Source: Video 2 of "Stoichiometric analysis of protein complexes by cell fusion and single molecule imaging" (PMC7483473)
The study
The authors develop a way to dilute labelled protein complexes inside cells for single-molecule measurements. Cells carrying the labelled protein are co-plated with U2OS human osteosarcoma cells that make the viral fusogen VSVG when given doxycycline. A few minutes in pH 5.5 buffer activates VSVG; normal medium is then restored.

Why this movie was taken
It is part of the basic description of the method, following a cell layer over a long period after the pH drop. The cells are most likely the doxycycline-induced U2OS VSVG line on a coated glass-bottom dish; the line is not stated for this movie. Oblique-illumination brightfield, grey scale, no fluorescent marker. The picture appears to be a 3 x 3 mosaic of adjoining fields, so straight seams and brightness steps between tiles are stitching effects. The printed clock runs from 0.00 to 30.40 hrs over 96 frames (about 19 min apart if evenly spaced). Scale bar 100 µm.

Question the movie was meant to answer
What happens to the appearance of the cell layer over the hours after the pH drop, and when?

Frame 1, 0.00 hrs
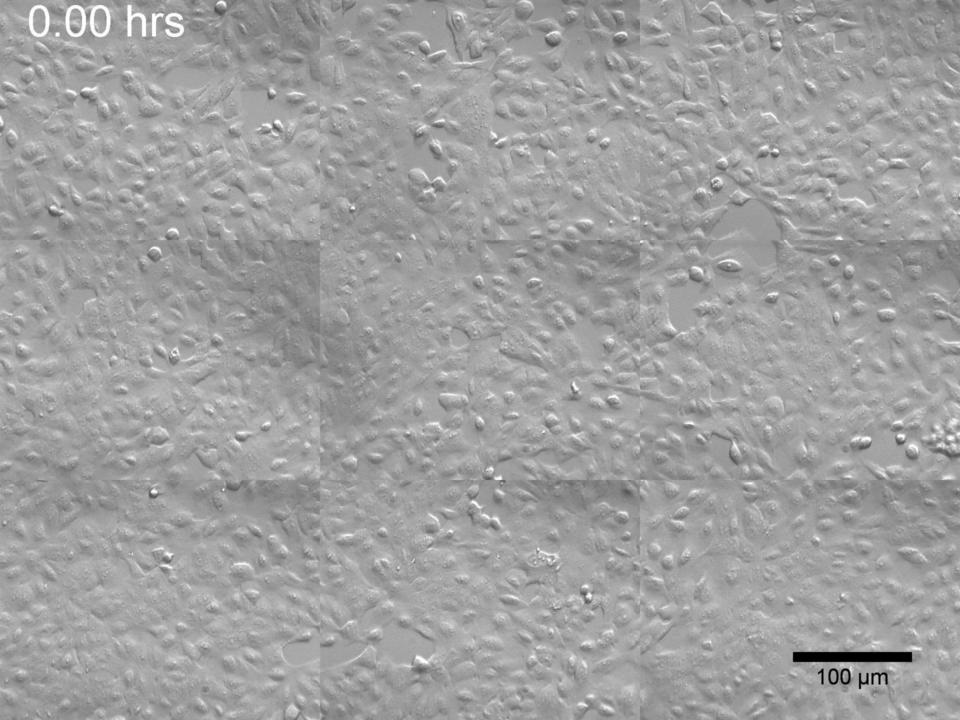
The system is a nearly confluent sheet of adherent cells, most likely U2OS cells induced to carry VSVG on their surface. Normally each cell keeps its own plasma membrane, cytoplasm and nucleus, grips the coated glass and crawls or divides independently. VSVG is a viral trimer that stays inactive at neutral pH. In other work, acid makes it refold, insert its hydrophobic fusion loops into a neighbouring membrane and pull the two bilayers together until they merge. Connected cells then share one cytoplasm, which is how the method dilutes labelled complexes. This movie asks how the sheet fares over the following hours.

At clock zero the cells are well spread and tightly packed. Their nuclear regions stand up as scattered low mounds amid thin, flat cytoplasm, and only a few bare gaps remain, some bordered by stretched, tapering cells. The scattered rounded, high-relief cells could be dividing, loosely attached or dying.

Some broad, smooth areas hold many nuclear mounds with no clear borders between them. Membranes may already have merged there, since VSVG acts within minutes, but borders in a crowded, unlabelled monolayer are faint anyway. Nuclei are not visibly gathered into clusters, so this frame alone cannot establish fusion.

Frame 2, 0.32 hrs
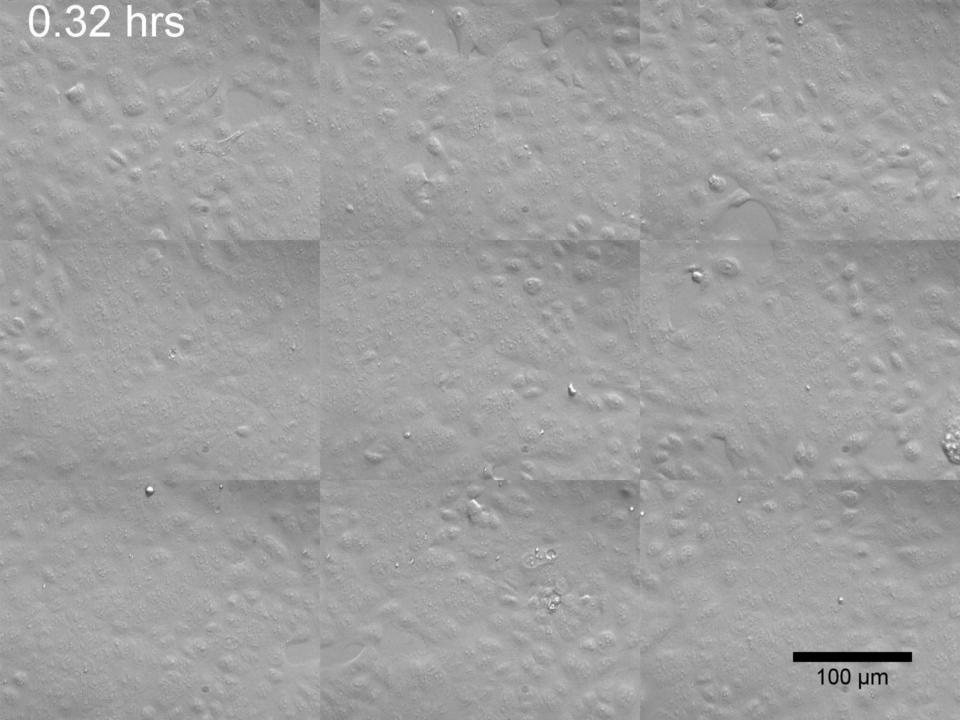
Within about 19 minutes the sheet changes from separate cells to something close to a continuous layer, as expected if acid-activated VSVG has merged neighbouring membranes into large syncytia. Most cell borders and steep cell edges have vanished, leaving broad, flat, granular cytoplasm dotted with faint round profiles, probably nuclei with their nucleoli. Many rounded cells and tapering cells beside gaps have also lost their relief; they may have been absorbed, flattened or, for loose ones, washed away.

Once cytoplasms join, the height differences between cells can level out, which probably explains the lost relief. Acid-induced swelling or a focus change could soften contrast too, but sharp particles and smooth arcs around persisting gaps argue against blur alone. Patches of raised, distinct mounds remain, so the change is uneven, and nuclei are still scattered rather than gathered. The abruptness suggests that most fusion came after clock zero, making my earlier suggestion of merged areas then less likely.

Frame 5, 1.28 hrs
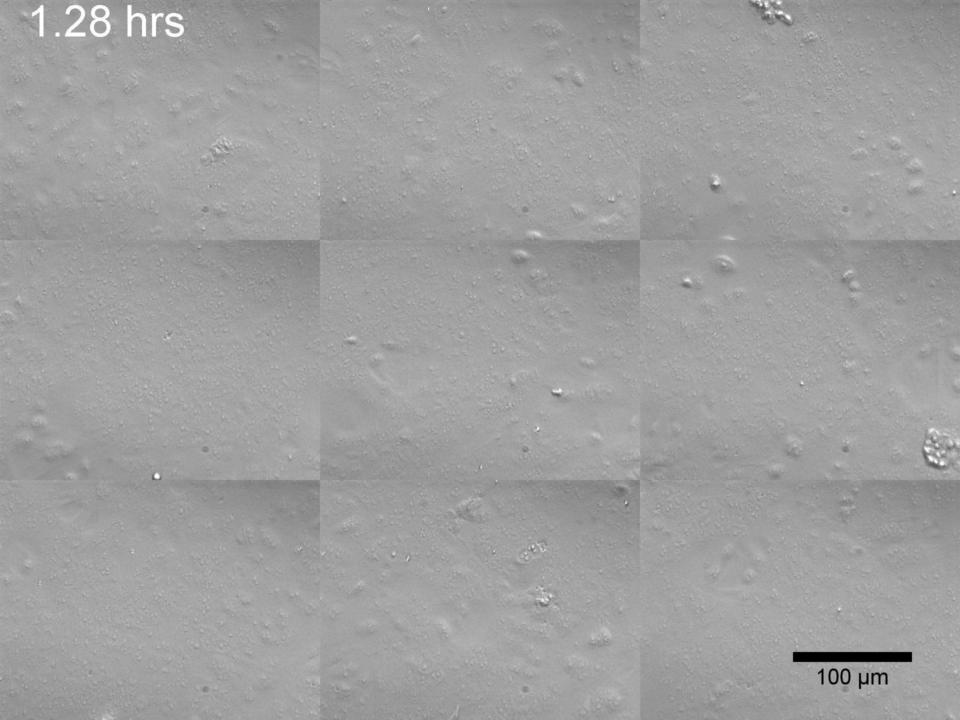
The sheet keeps levelling into one thin, shared cytoplasm, finishing much of what the first 19 minutes began. Cell-scale relief roughly halves again between 0.32 and 1.28 hrs, a smaller step than the abrupt first drop. The patches of raised mounds that persisted at 0.32 hrs sink steadily, most by 0.96 hrs, leaving fine speckles that are probably nucleoli and granules. VSVG drives fusion only in acid, so if neutral medium was already back, this is probably slow widening of existing fusion pores and relaxation of joined cells rather than new fusion.

The sheet also spreads over bare glass: the arc-edged gap shrinks and fades by 1.28 hrs, and most others disappear too. Flattening and edge protrusion could both contribute.

A few isolated mounds and a short chain stay raised, probably unfused or late-joining cells. One tapering cell, already beaded, collapses into a granular clump, suggesting damage or death. In other VSVG-fused cells, nuclei converge within about an hour (PMC8302681), but no gathering is obvious here, perhaps because so broad a sheet has no single centre.

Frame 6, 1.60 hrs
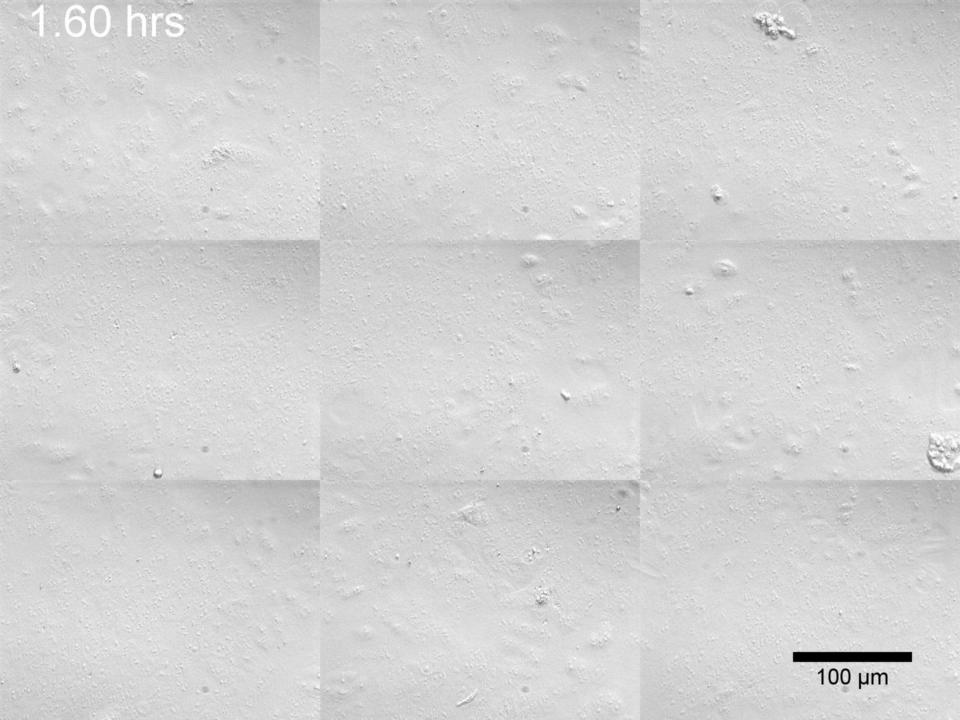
The fused sheet is still relaxing, but more slowly, and it now looks close to its flattest. Most mounds left at 1.28 hrs sink further: the short chain loses height and a neighbouring pair merges into one low, elongated swelling, as expected if late-joining cells are draining into the shared cytoplasm. A few domes persist, so some cells may never have fused. The whole field brightens at once, which is an illumination change and not a cell response, so small differences in relief deserve caution.

The fine speckles now look more patchy, in small groups separated by smoother cytoplasm. They are probably nucleoli and granules, and the grouping could be an early sign of nuclei drawing together, but sharper focus would look similar. A few faint streaks and shallow arcs appear, perhaps folds or tension lines in the thin layer. The granular clumps persist on the sheet without being absorbed, which fits dead or dying cells.

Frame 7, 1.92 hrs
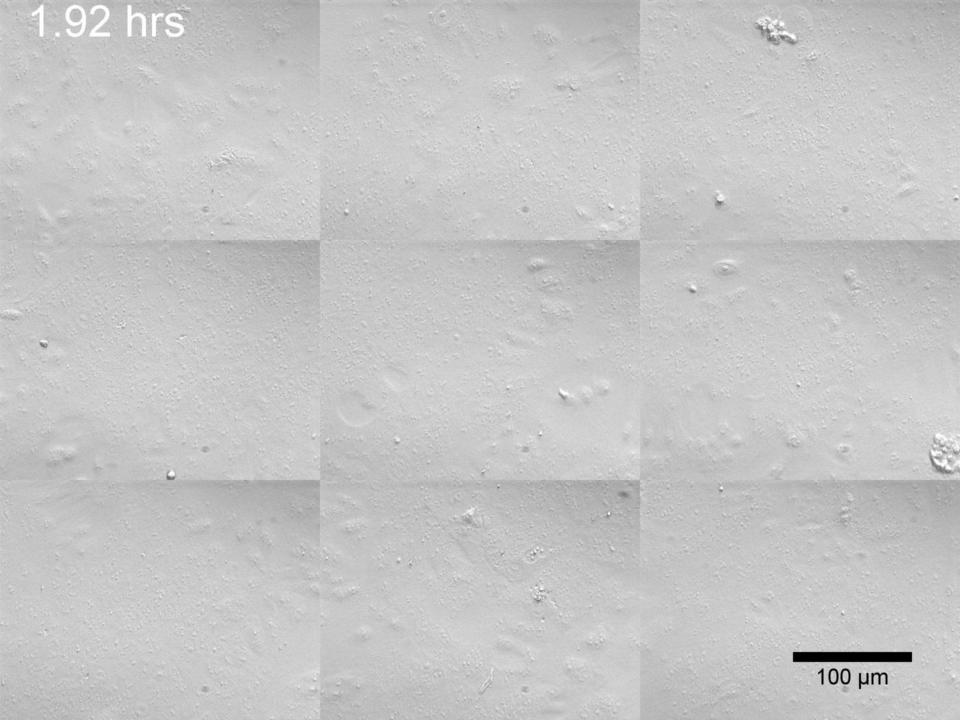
The shared cytoplasm has largely finished levelling and now seems to be rearranging its contents, though only slightly. The short chain of raised cells that was still visible at 1.60 hrs has almost sunk into the layer. Elsewhere low relief returns: a small row of soft domes appears beside a bright granular body, and another loose group lines the edge of a smooth, speckle-poor area. These domes are probably nuclei or thicker cytoplasm being moved together. In other virus-induced syncytia, microtubules and their motors gather nuclei, but unlabelled nuclei cannot be followed confidently here, and most speckles remain scattered.

A smooth, rounded outline has sharpened within the sheet, perhaps a thin spot, a fluid-filled blister or a gap reopening under tension. Two compact bright bodies shift along the layer, so they are probably loose dead cells or debris, while the larger clumps stay attached and unabsorbed. The sheet remains continuous, with no broad retraction.

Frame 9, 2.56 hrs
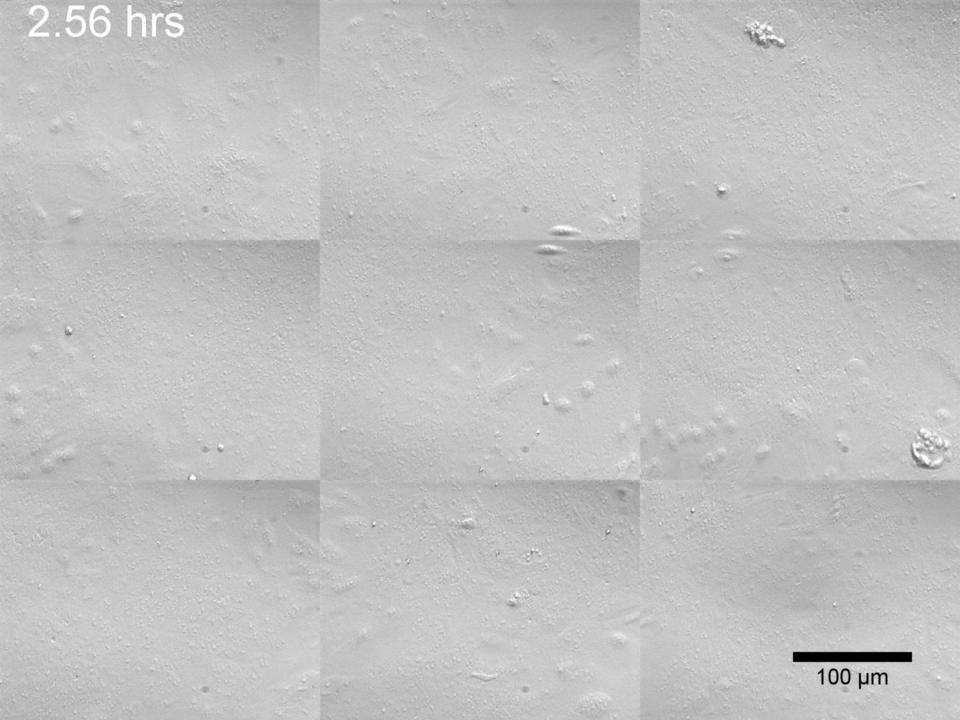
The shared cytoplasm is now moving its contents around, while the layer itself stays continuous. The loose group of domes beside the smooth, speckle-poor area has sharpened into a row of distinct, roughly nucleus-sized bumps, and a few more rise near another edge of the sheet. These are probably nuclei pushing up the thin layer, but nothing labels them. The small row beside the bright granular body has spread apart rather than tightened, so the earlier idea of nuclei being drawn together is not supported there.

Attached clumps shift by different amounts, one by about 20 µm, which points to local flow or pulling in the sheet, probably by actomyosin or microtubule motors, rather than stage drift alone. A low mound has become a steep, spindle-shaped ridge, perhaps cytoplasm gathered under tension or a cell that never fully joined.

The smooth, rounded outline has faded, so it was probably a passing thin spot or blister and not a gap reopening.

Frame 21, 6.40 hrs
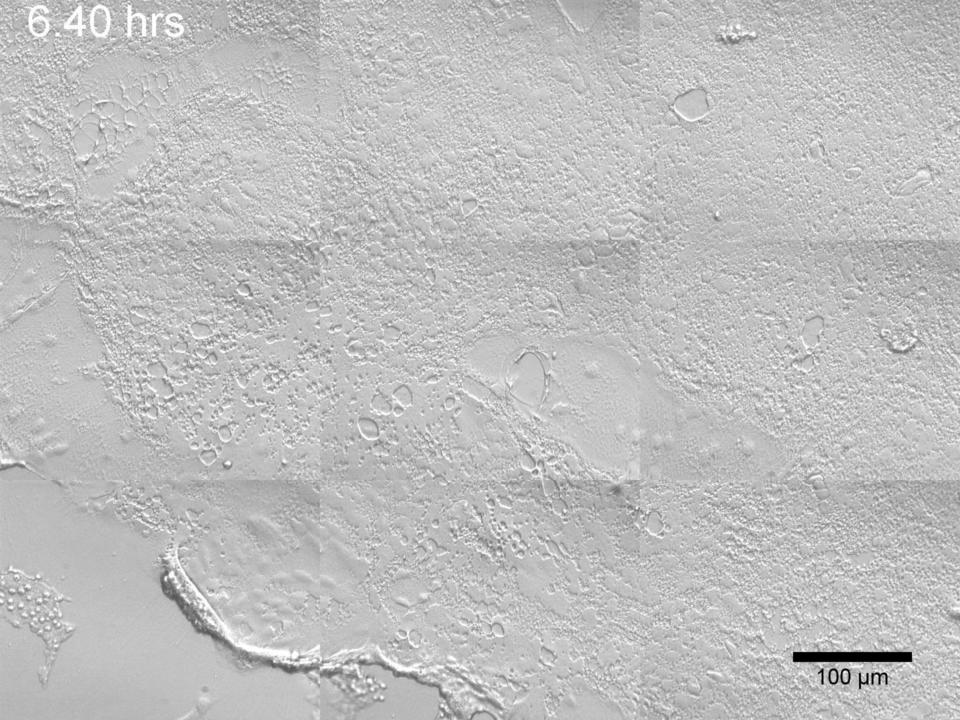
The syncytium shifts from levelling out to structural breakdown: its cytoplasm coarsens, swollen compartments appear, and the sheet peels and tears. By 3.20 hrs beaded granules are spreading through most of the layer, and by 4.48 hrs rounded, clear-edged compartments appear, many later reaching about 20–30 µm. These are probably vacuoles, perhaps from endosome swelling, since endocytosis rises after VSVG fusion in other cells (PMC8302681), or from failed ion and water control. The largest outlines, in smooth territories, could be thin spots or holes.

The layer is unbroken at 3.84 hrs, but by 4.16 hrs a free edge has swept in from beyond the view. A droplet-studded strip already lies behind it, so the cytoplasm there blistered before or as it peeled. By 4.80 hrs bare glass separates most of this strip from the main sheet. By 5.12 hrs the strip has shrunk into an island, while the main edge has gathered into a thick rim. This fast recoil, then near standstill, suggests tension, probably actomyosin-driven, that overcame adhesion and was then released.

Smooth territories keep their fine texture and faint domes, so they are cell-covered, possibly separate syncytia or unfused cells. Those domes barely move, weakening my idea that they were being transported. The spindle-shaped ridge flattens away.

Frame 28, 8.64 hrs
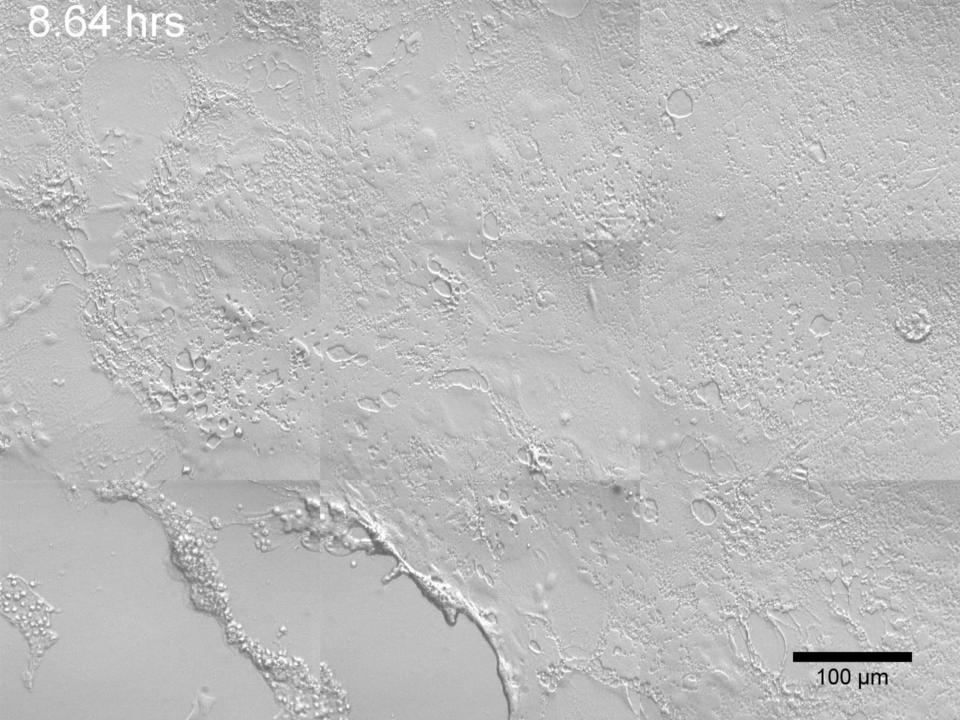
The syncytium tears a second time, so my earlier idea that the first rupture had released its tension was incomplete: the layer either kept pulling or rebuilt that pull, probably through actomyosin. The thick rim barely moves until 7.68 hrs, although a gap opens farther along the edge. By 8.00 hrs the smooth territory behind the rim has split, and by 8.32 hrs its new edge has recoiled well inward, trailing thin strands. The bare glass left behind confirms that this territory was a thin cellular film. The rim stays behind, so it was firmly anchored, and it loosens into a droplet-studded cord, probably blebs or vesicles from dying cytoplasm.

Elsewhere the beaded granules become sparser and gather into clumps, while smooth areas widen and branching strands appear around clear patches. The cytoplasm is probably draining into thicker islands. The foam-like group of large compartments largely disappears, which suggests merging or collapse, but other vacuoles persist, so the breakdown is uneven.

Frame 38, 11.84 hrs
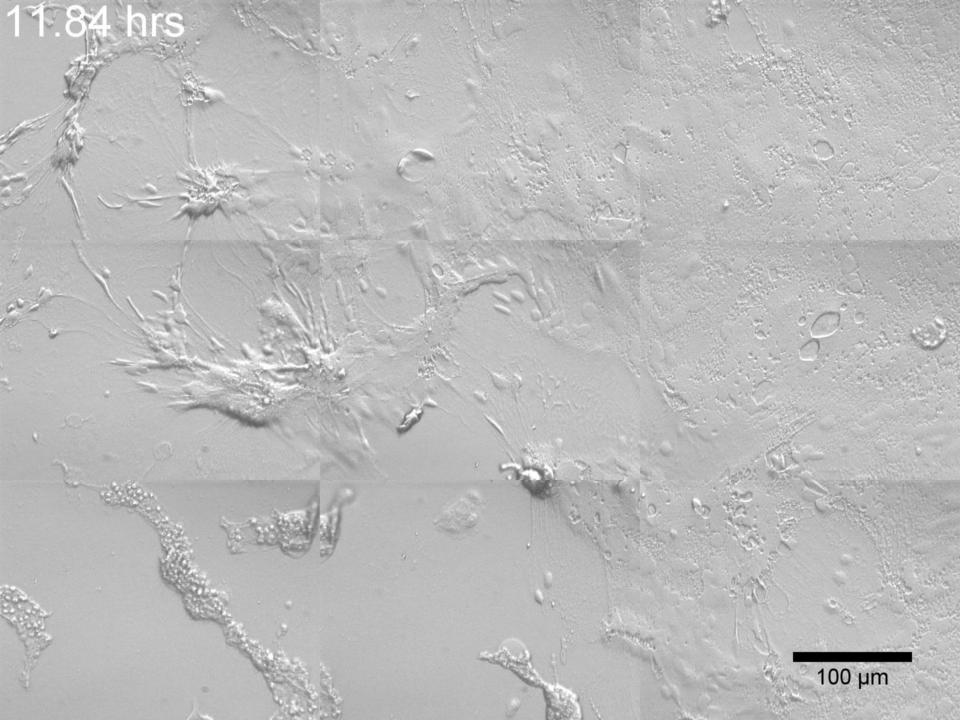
The syncytium is now contracting as well as tearing, and its cytoplasm is being pulled into thick, ribbed masses. Between 9.60 and 10.24 hrs the edge rim snaps. One piece shrinks away, while the other straightens into a cable between an anchored remnant and the sheet. By 11.84 hrs that cable has broken too: one end has collapsed into a compact knot and the other into loose flaps. Straightening followed by recoil fits sustained tension, probably from actomyosin.

In the neighbouring beaded territory, ribs appear by 10.24 hrs and the vacuole group is lost. The largest change comes after 11.20 hrs, when star-shaped clumps with radiating strands stand out beside widening clear areas. This supports my suggestion of cytoplasm gathering into islands, but by contraction more than passive draining. The strands are probably retraction fibres or stretched cytoplasm held at surviving adhesions.

The droplet-studded cord barely moves, as expected if it is dead. The layer farthest from the tears keeps its granules and vacuoles, so collapse is still regional.

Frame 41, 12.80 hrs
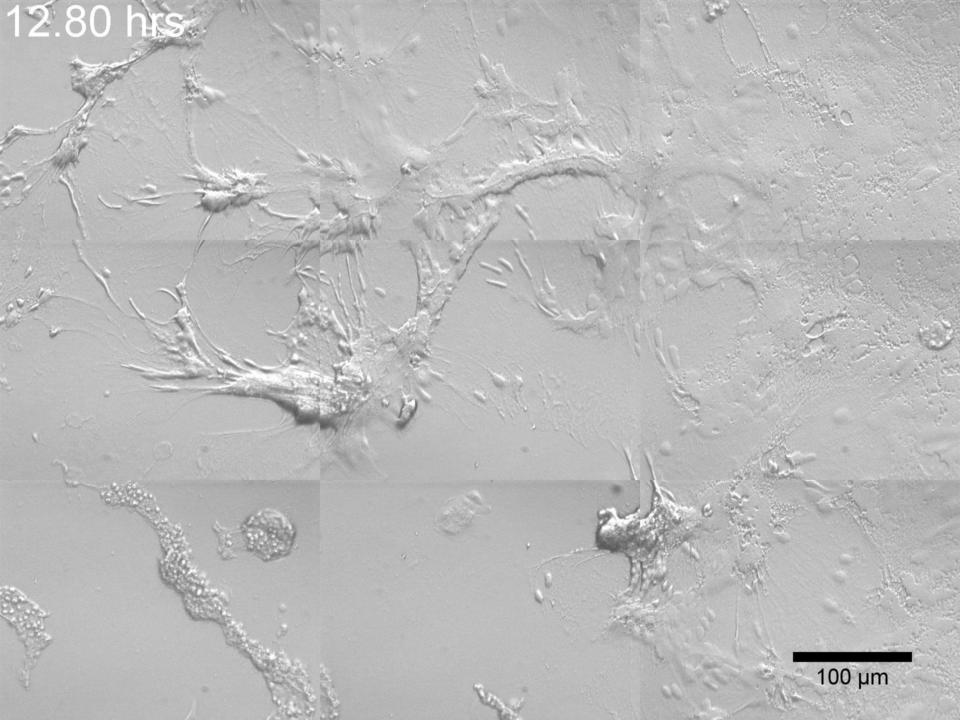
The syncytium's contraction now spreads deeper into the sheet, and the layer pulls back as thick, arched edges. By 12.16 hrs the central edge starts sweeping into the beaded territory, and by 12.80 hrs it has become a long curved cable with widening clear glass behind it. An edge arching between anchor points suggests contractile tension, probably actomyosin, working against surviving adhesions. Small elongated bodies, roughly nucleus-sized, stay in place as the edge withdraws. They are firmly attached, perhaps unfused cells or nuclei with a little cytoplasm as well as plain membrane remnants.

The compact knot travels roughly 90 µm into its sheet, growing as it gathers cytoplasm and trailing retraction fibres. The detached flaps round into a droplet-filled ball by 12.16 hrs, as a fragment would once its anchors let go, then barely change.

Farther in, paired large vacuoles hold until 12.16 hrs, then deform and collapse by 12.80 hrs as new ridges appear nearby. My description of the far layer as spared no longer holds, although its outermost part still keeps its granules.

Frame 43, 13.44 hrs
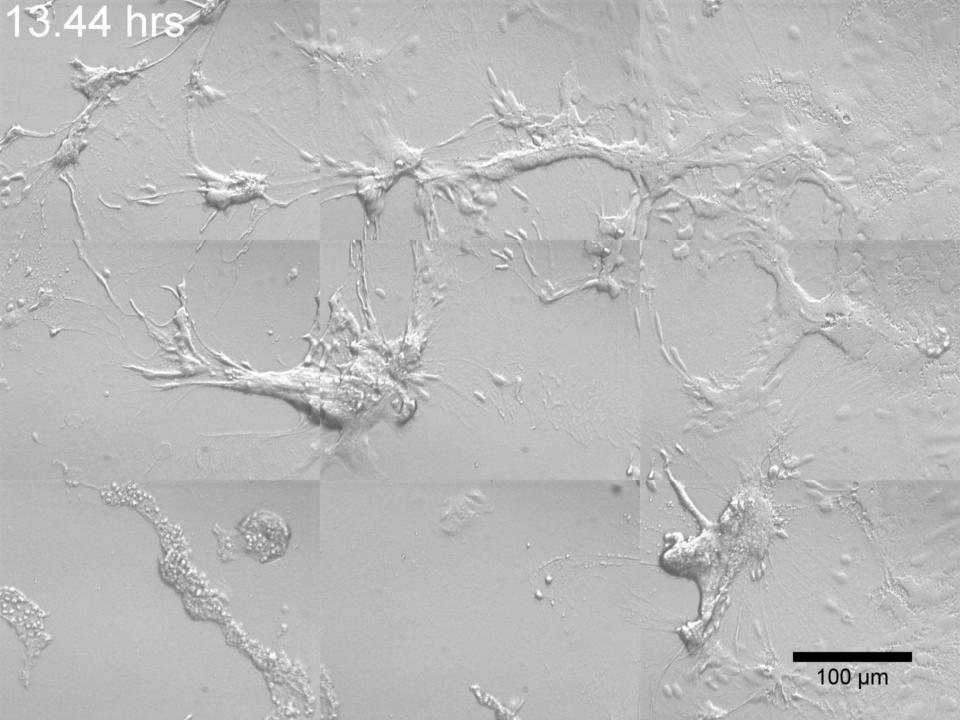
The syncytium keeps contracting, and the collapse now travels through the layer as a branching network of cables. The compact knot moves about 50 µm farther in, mostly after 13.12 hrs. First its flanking edges tighten into thick arms. It then joins a granular mass gathered from the beaded clusters ahead, fringed by short radiating fibres. Pulling against the intact layer, probably by actomyosin, would explain both the movement and the growth, while the beaded thread left behind is probably a failing retraction fibre.

The central edge straightens as the diagonal sheet linking it to the ribbed mass thins into a few strands and gathers into a star-shaped node. New edges extend the cable outward and arch around a clear area, meeting at a Y-shaped junction by 13.44 hrs, as expected where several tension lines share an anchor.

The outermost layer is also changing: its scattered granules gather into patches with smooth areas between them, so my earlier description of it as keeping its granules is now only partly true. The droplet-studded cord and ball stay inert.

